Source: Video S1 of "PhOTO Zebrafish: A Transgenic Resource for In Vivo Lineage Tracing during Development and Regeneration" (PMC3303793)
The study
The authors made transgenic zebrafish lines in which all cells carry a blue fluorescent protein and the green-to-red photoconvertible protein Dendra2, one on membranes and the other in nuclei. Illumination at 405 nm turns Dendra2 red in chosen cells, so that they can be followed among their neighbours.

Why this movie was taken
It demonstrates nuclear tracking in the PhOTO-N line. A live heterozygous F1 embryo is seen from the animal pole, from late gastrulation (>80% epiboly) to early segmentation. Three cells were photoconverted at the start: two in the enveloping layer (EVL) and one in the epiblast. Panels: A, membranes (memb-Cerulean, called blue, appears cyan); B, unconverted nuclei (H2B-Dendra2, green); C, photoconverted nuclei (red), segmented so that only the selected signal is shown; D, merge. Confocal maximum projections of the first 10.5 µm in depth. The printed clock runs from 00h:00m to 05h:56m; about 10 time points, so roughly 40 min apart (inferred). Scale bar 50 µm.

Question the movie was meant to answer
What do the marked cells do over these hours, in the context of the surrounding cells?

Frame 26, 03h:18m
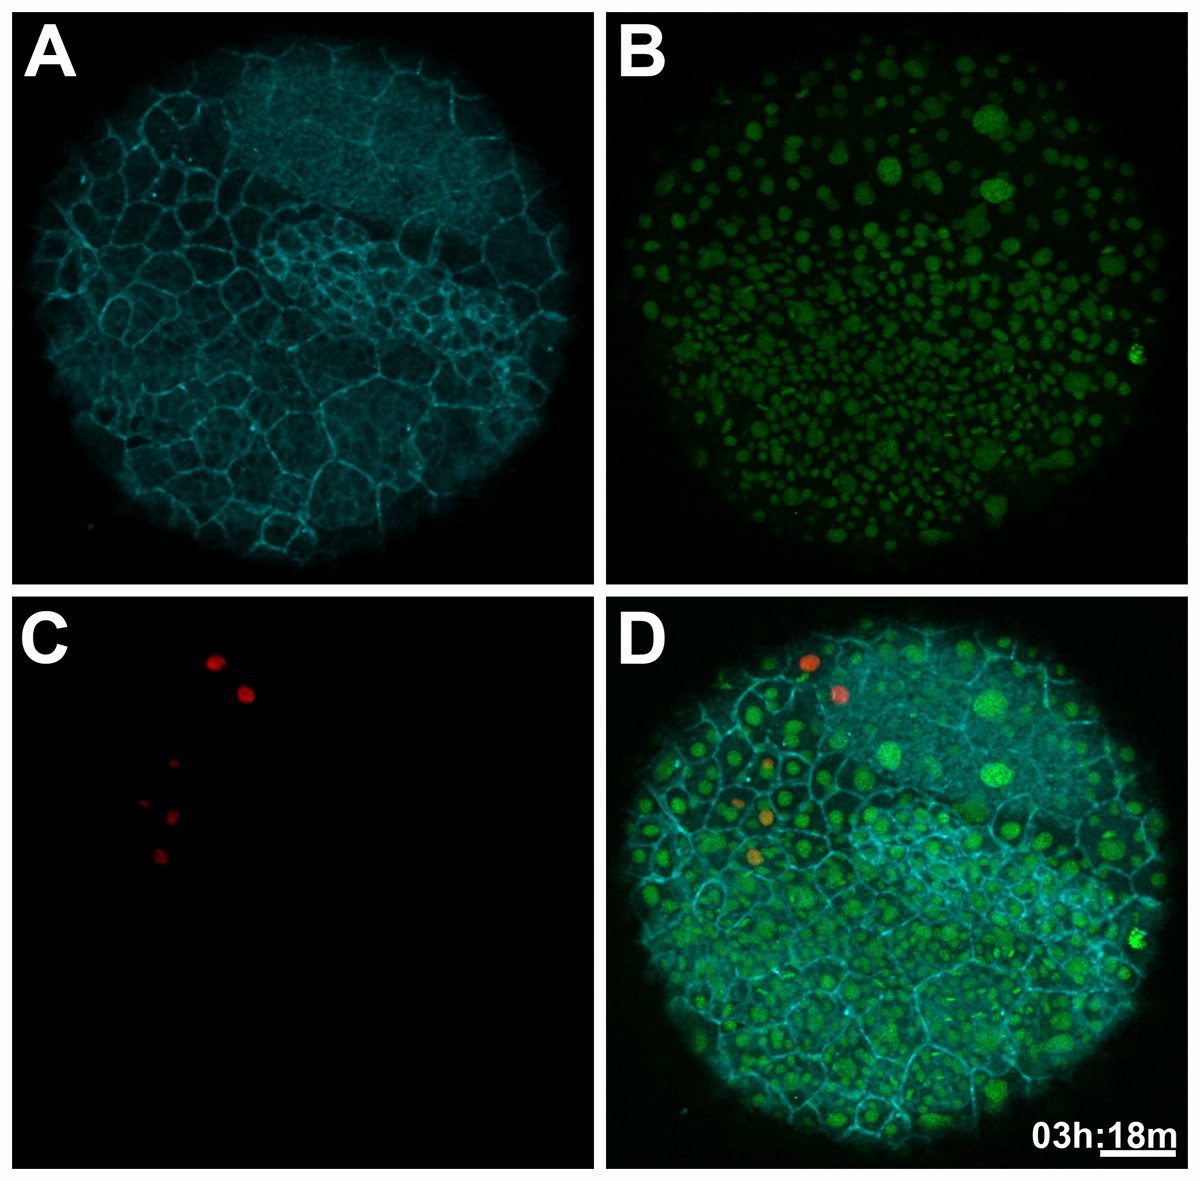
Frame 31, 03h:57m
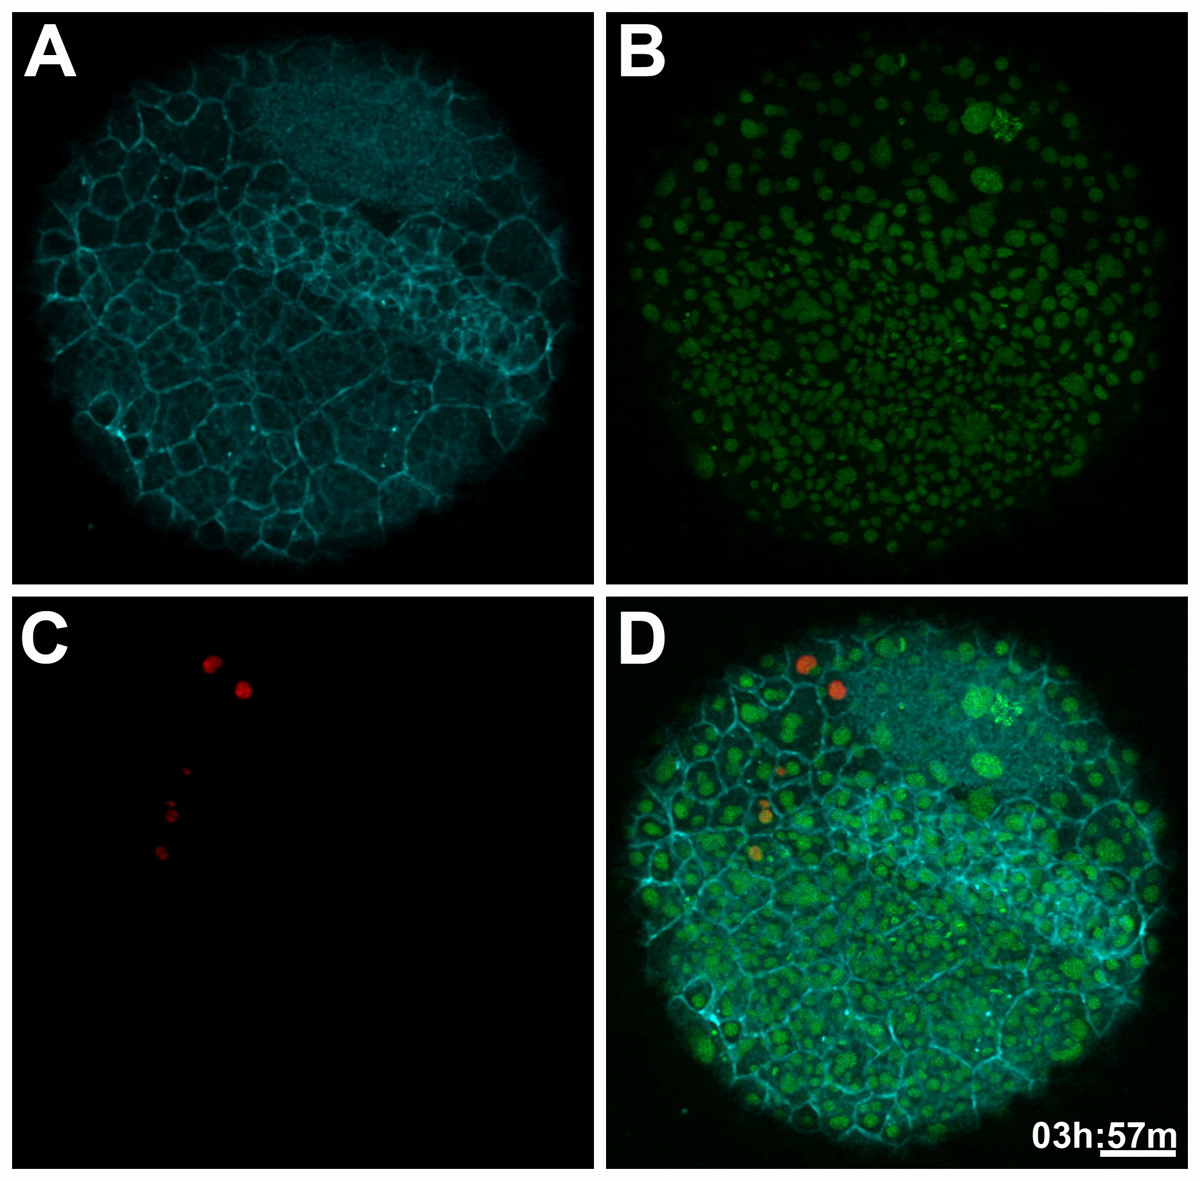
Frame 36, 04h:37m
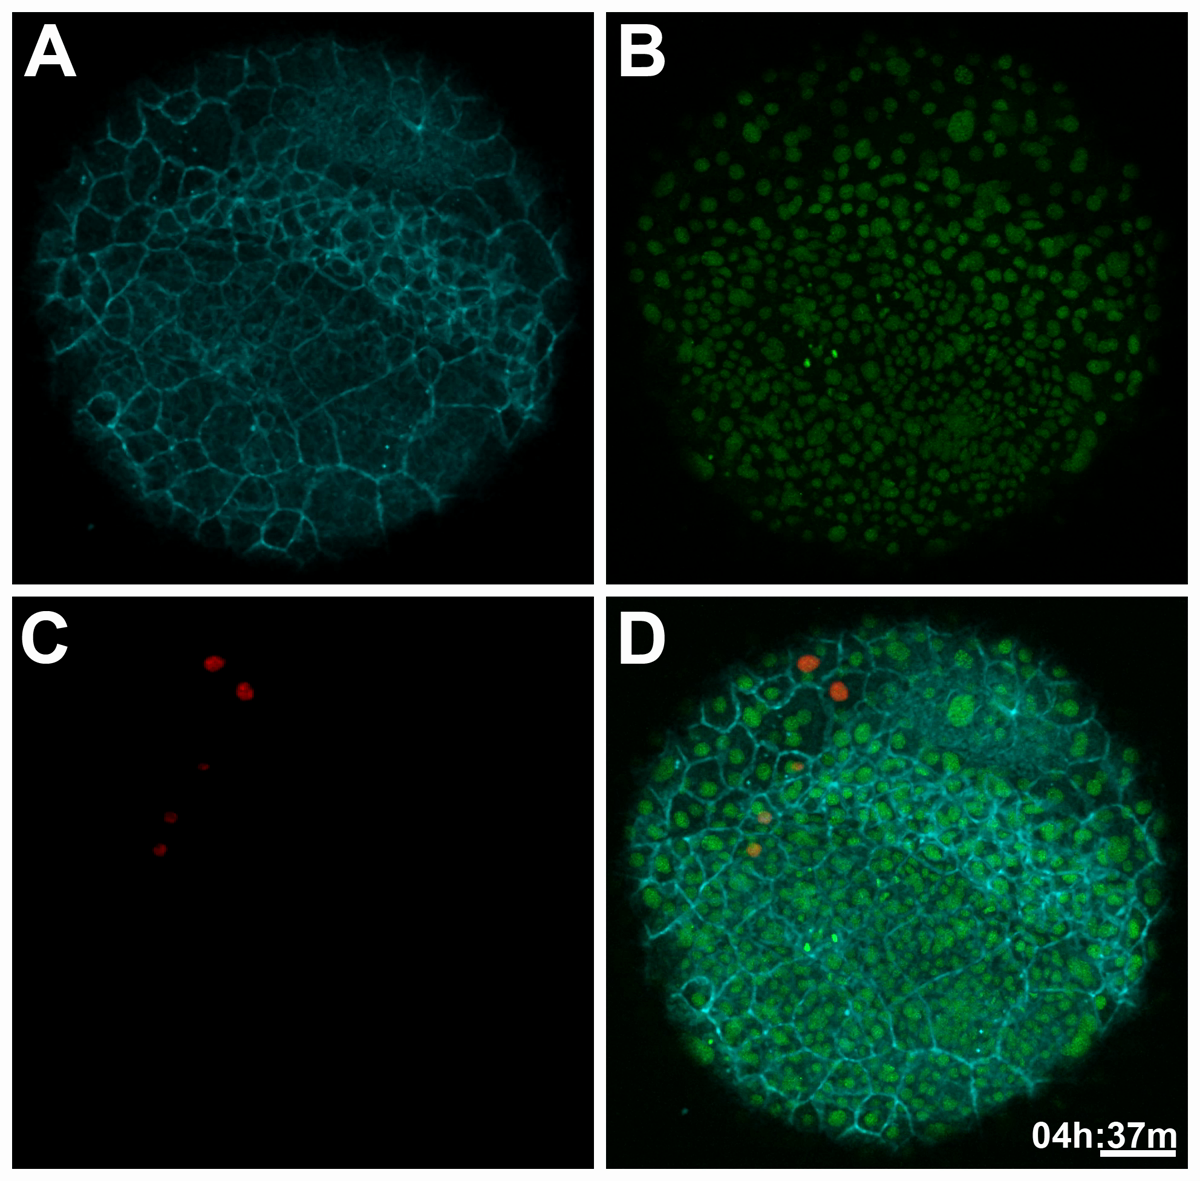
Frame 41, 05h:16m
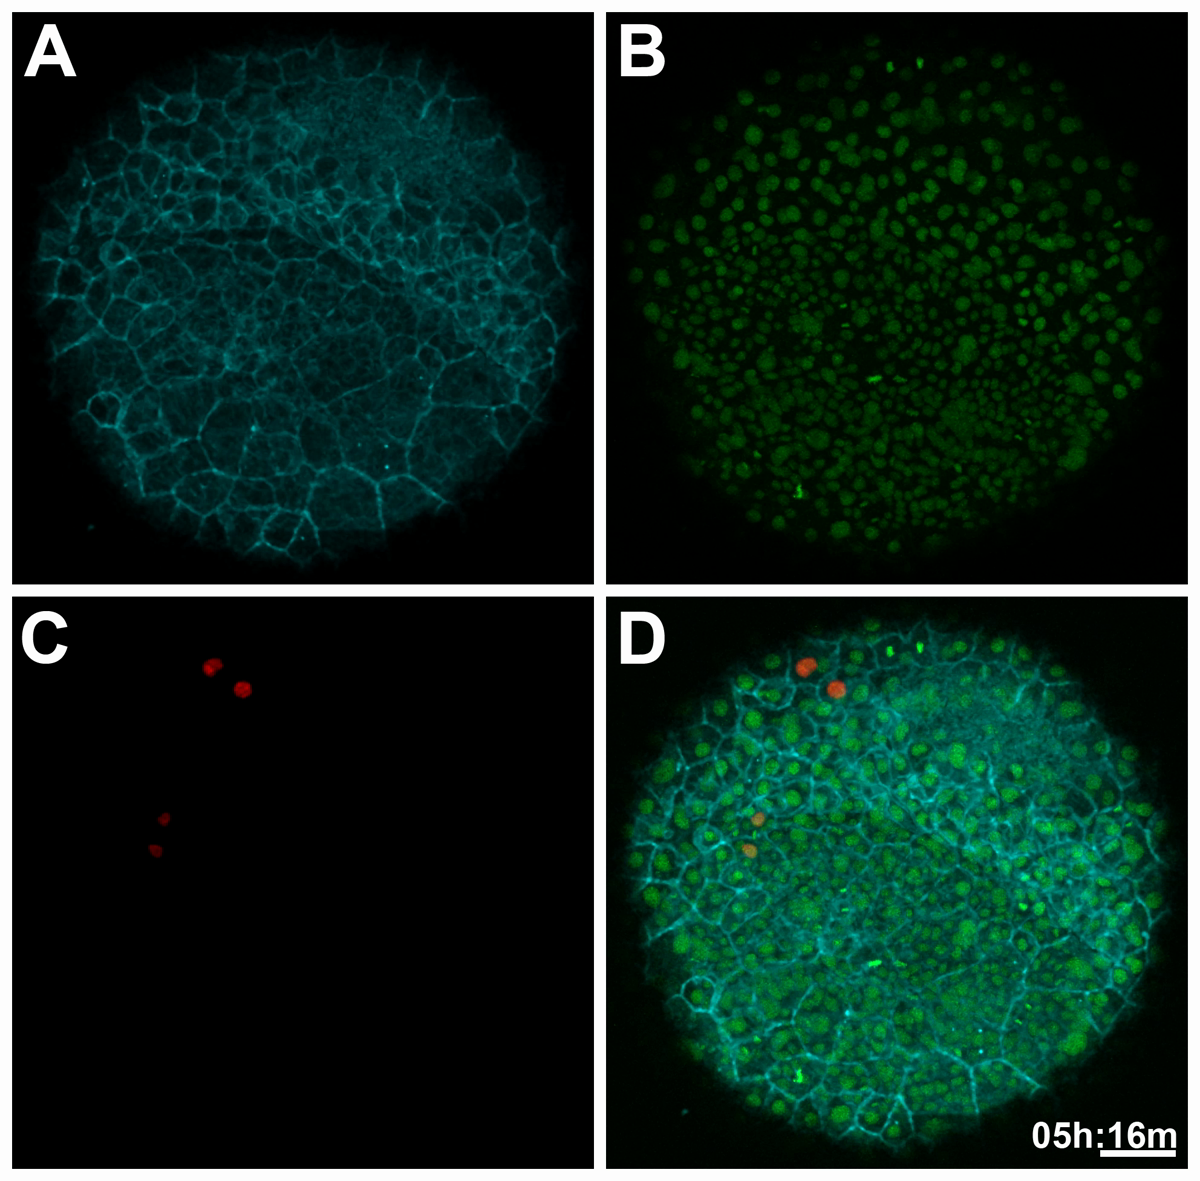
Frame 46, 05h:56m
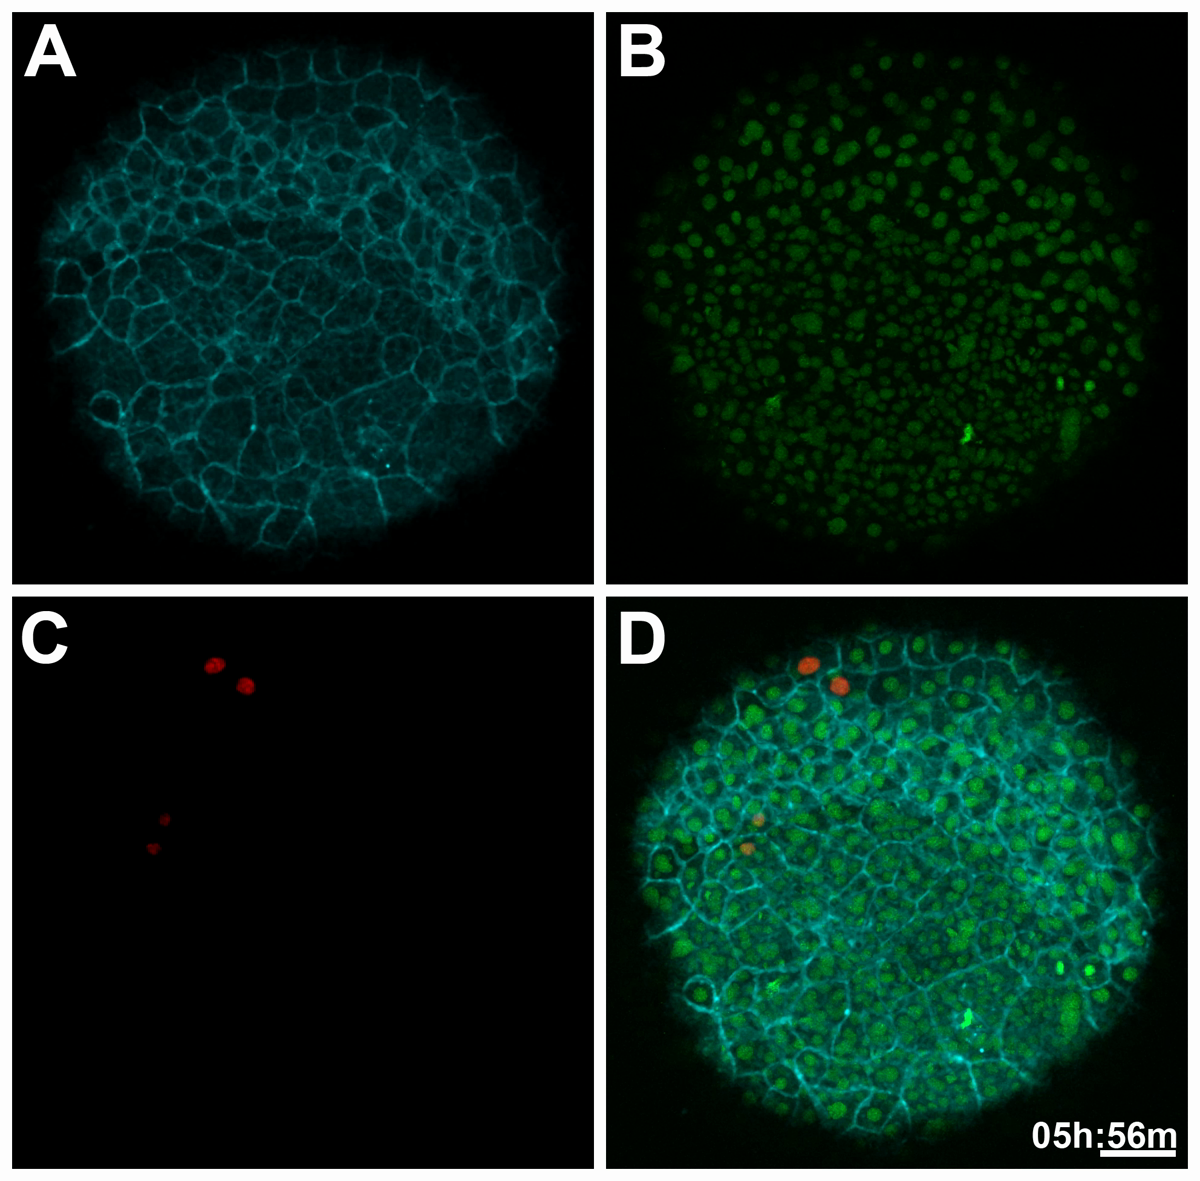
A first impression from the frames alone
A giant cell's branched mitosis is followed by a star of membrane borders at the same spot, then by small mononucleate cells. Frames: at 03h:57m a branched figure of condensed H2B-Dendra2, about 20 µm across, lies beside an interphase giant nucleus. At 04h:37m several memb-Cerulean borders radiate from a bright point almost exactly there. By 05h:16m to 05h:56m small round nuclei and many borders occupy the area and no giant nucleus remains. Established: ordinary EVL cells divide in two, yolk syncytial nuclei normally stop dividing before gastrulation, and multinucleate EVL cells can undergo multipolar cytokinesis in rab25 mutants (cited in the summary). Inference: a very large polyploid or multinucleate EVL cell is cleaved by several furrows at once, restoring normal-sized cells in a non-mutant embryo. Extrusion, a junctional rosette or a depth change could mimic the star.

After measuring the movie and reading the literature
Large skin cells of one embryo split three ways
In this one zebrafish embryo, three of eight classified divisions in the outer covering layer look like splits into three or more parts, but nothing was traced through time gaps of 40 minutes, and a second embryo showed only two-way divisions.

The key tests cannot be run: there are no images between 03h57 and 04h37, no depth slices and no spindle label. What follows is form seen at 40-minute steps.

The enveloping layer (EVL) is the flat outer epithelium of the fish embryo. The first reader proposed that a giant cell there was cleaved by several furrows at once.

The images are as described. At 03h57 a branched chromosome figure about 20 µm wide lies beside a smooth giant nucleus. At 04h37 it is gone and borders radiate from a bright point 4-9 µm away. That point is new: its membrane signal rises from 57 and 65 to 133, above any earlier peak in the patch. Before, the site was the open middle of one large EVL outline.

Two other cells, outside the patch, look similar. A Y-shaped plate at 00h00 is followed by a three-way junction with a nucleus in each compartment. A branched plate at 00h40 is followed by several new borders. I classified eight EVL divisions in this embryo by eye: three look multipolar, five two-way, including the two marked cells. Two more were unresolved and one had no later image.

The counts also speak against a general rule. In the one independent embryo, five of five traced EVL-scale divisions looked two-way. Of the two clear multipolar cases, one keeps a product with two abutting nuclei to 03h18, and the other is hidden by deep cells from 01h59. So a return to normal single-nucleus cells is not shown. Ploidy is untested: H2B totals do not separate the classes. The cause is unknown.

Two parts of the original story are unlikely. The bright giant nuclei are probably yolk nuclei beneath: their count goes 10, 5, 2, 0, 1, 2, 2, 0, 0, 0, and surface cells should not leave and return. Against this, the deeper projection of the second embryo shows none. The late small cells seem to be mostly the deep-cell front moving with the head, though they were not tracked.

Figure S2 prints two of the branched figures without comment. The nearest paper opened is the rab25 mutant EVL, where multinucleate cells attempt multipolar cleavage and often fail. What remains new is apparent multipolar cleavage in one embryo with no known mutation: a modest new case of a known kind, about 65% likely for the reported event. Full stacks every one to two minutes with membrane and centrosome labels would decide it.

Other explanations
1. Abnormal condensation or mitosis of a yolk syncytial nucleus, with unrelated EVL border change above (about 18%). For: in the granular patch, next to giant nuclei; larger and looser than the other figures (455 px against 171-190 px, different thresholds); a blurred giant nucleus at the spot in frame 36. Against: yolk syncytial nuclei normally stop dividing before gastrulation (established knowledge), and the sequence also occurs outside the patch.

2. Ordinary two-way EVL division plus deep-cell borders projected into a star (about 10%). For: most EVL divisions counted are two-way, and deep cells arrive then. Against: three or more borders meet at one new bright point.

3. Extrusion or rosette (about 5%). For: bright apex that fades by the next image. Against: no condensed remnant at frame 36; new compartments.

4. Pre-existing junction revealed by a depth change (about 2%). Against: signal at the point was 57 and 65 before and 133 at the star.

Late small cells: deep-cell immigration preferred over daughters; the dense-border front sweeps across the patch from frame 26 to 46. They were not tracked cell by cell.

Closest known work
PMC8034978 (Rab25 in zebrafish EVL, eLife 2021), opened at relevant passages. Same: EVL, bi- and multinucleate cells that stay mitotically active and attempt multipolar cytokinesis. Different: maternal-zygotic rab25 mutants, earlier epiboly, cleavage often failing. What is left as new: apparent multipolar cleavage in a transgenic embryo not known to carry such a mutation, at late gastrulation, with furrows that seem to form compartments; one of three events keeps a two-nucleus product.

PMC10958491 (asynthetic fission in larval zebrafish skin), abstract only. Same: superficial epithelial cells, variable DNA content. Different: larval, no DNA replication, no multipolar plate.

PMC6721694 (heat-induced multipolar divisions in cancer cells), abstract only. Same: multipolar division of polyploid cells. Different: culture under stress.

Ten searches, open-access titles and abstracts only, gave no report in a non-mutant gastrula.

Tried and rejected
Cannot be run: images between 03h57 and 04h37, z-slices, spindle or centrosome labels, daughter tracing.

Run and against or inconclusive:
- Integrated H2B as ploidy: inconclusive.
- Fate of daughters: frame-1 trio lost by frame 16; frame-6 case keeps a paired-nucleus product to frame 26.
- Count of other EVL divisions in S1: five two-way, two unresolved, one without outcome.
- Independent embryo: five two-way.
- Automatic detection of condensed figures also picked bright interphase nuclei, so events were chosen by eye and the sample may be incomplete.
- Giants as EVL nuclei: judged less likely because they come and go. Against the yolk reading: the deeper 21 µm projection of Video S3 shows no comparable giants (largest 414 px against 1,050 px, relative threshold) and no granular patch.

Run and in favour: new bright point at the star.

